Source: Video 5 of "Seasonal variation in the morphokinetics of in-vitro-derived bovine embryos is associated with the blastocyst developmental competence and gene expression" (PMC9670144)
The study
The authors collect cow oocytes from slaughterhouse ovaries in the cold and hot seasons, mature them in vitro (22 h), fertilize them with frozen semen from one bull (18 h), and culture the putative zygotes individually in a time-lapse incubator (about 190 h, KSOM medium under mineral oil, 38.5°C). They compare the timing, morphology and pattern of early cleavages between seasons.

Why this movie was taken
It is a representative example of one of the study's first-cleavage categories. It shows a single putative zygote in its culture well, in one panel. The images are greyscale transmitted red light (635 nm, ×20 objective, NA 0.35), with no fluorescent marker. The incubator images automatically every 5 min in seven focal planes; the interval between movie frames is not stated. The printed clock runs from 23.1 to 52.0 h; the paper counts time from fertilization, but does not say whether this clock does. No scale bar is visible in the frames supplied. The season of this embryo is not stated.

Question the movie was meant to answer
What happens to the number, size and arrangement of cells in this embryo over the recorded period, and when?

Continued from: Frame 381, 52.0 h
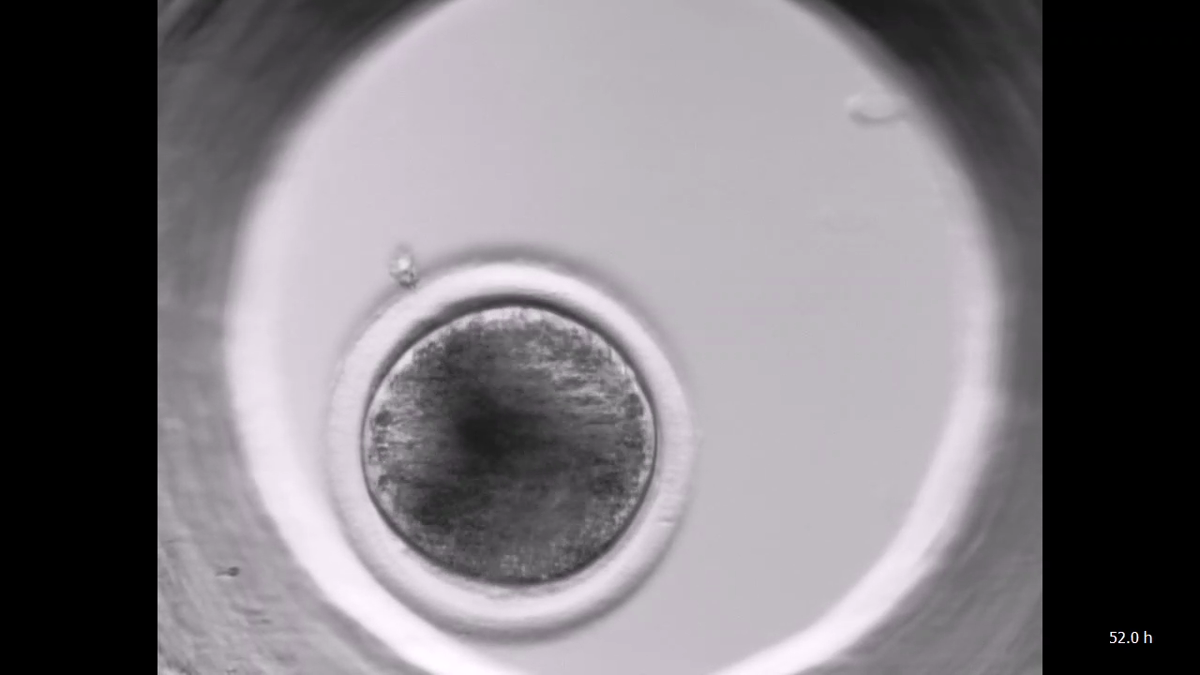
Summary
A bovine zygote should split its cytoplasm without growth, using stored maternal products and an actomyosin ring positioned by the spindle. This embryo was one round cell from 23.1 h until it contracted and furrowed at about 27.3-27.6 h into at least two overlapping lobes. They kept a cleft for more than ten hours, with granules first withdrawn from the cortex, then slowly spreading back. The boundary was then lost in steps. Opposite the grainy material, the notch between the lobes flattened and one continuous arc replaced it by 38.0 h. That surface retracted strongly from 38.0 to 38.6 h, while the cleft beside the grainy material shrank and disappeared by about 39.2 h. A corner and shallow cleft reappeared near the old notch site and smoothed by 39.3-39.5 h, but no lasting new furrow formed. Granules again cleared from the cortex and had refilled all but a thin rim by about 48.8 h. The embryo remained a single round body until 52.0 h. The probable sequence is a first cytokinesis that was incomplete or reversed, then a second mitosis-like cycle without lasting division. Nuclei and spindles were never visible.

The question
The movie answers this largely for outline, less for true cell number. The apparent cell number goes from one (23.1 h) to at least two lobes (about 27.6 h) and back to one outline (by about 39.5 h; shown at 41.2 and 52.0 h). The two ends of the boundary were lost at different times: by 38.0 h on one side and by about 39.2 h on the other. At 38.6 h a shallow remnant of the cleft was still present. The lobes overlapped and looked somewhat unequal, but their volumes cannot be measured. A third blastomere was never established. The final body is within about 2% of the zygote's width, which supports reverse cleavage over loss of a cell. This agrees with the authors' category for the movie, two blastomeres becoming one. Complete initial separation and true fusion remain unproven, because a boundary could be hidden in depth.

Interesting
First, the boundary begins to disappear just before the second contraction, about 10.5 h after the first furrow. That is when normally dividing embryos make their second cleavage (medians 9.7 h apart [PMC9604948]). Mitotic rounding may have reopened an incompletely sealed bridge; fusion of separate daughters is the alternative, and work on bovine reverse cleavage also leaves both open [PMC13256426]. My confidence is high for the timing of outline loss and low for the mechanism. Membrane-labelled live imaging, with dye injected into one lobe at 30 h, would test whether the cytoplasm was still shared.

Second, cortical clearing and slow refilling follow both contractions, although the second leaves no lasting furrow. The cytoplasmic cycle may therefore continue when cytokinesis fails. However, clear caps are not a strict cycle marker. In Supplementary Movie 2 they shrink between divisions and return, but in Supplementary Movie 1 they persist through to the second division. My confidence is high for the granule movement and low to moderate for its link to mitosis. Imaging lipid droplets, tubulin and chromatin together, with actin or microtubule inhibitors, would test this.

Third, no contraction appears by 52.0 h, and an off-centre dense mass persists. The cycle may have slowed or arrested, perhaps with organelles gathered around several nuclei or one polyploid nucleus. In a related study none of 27 reverse-cleaved bovine embryos became a blastocyst [PMC9604948]. My confidence is low, since a third contraction would be only about two hours late when the recording ends. Longer imaging, DNA staining and chromosome counts would test it.

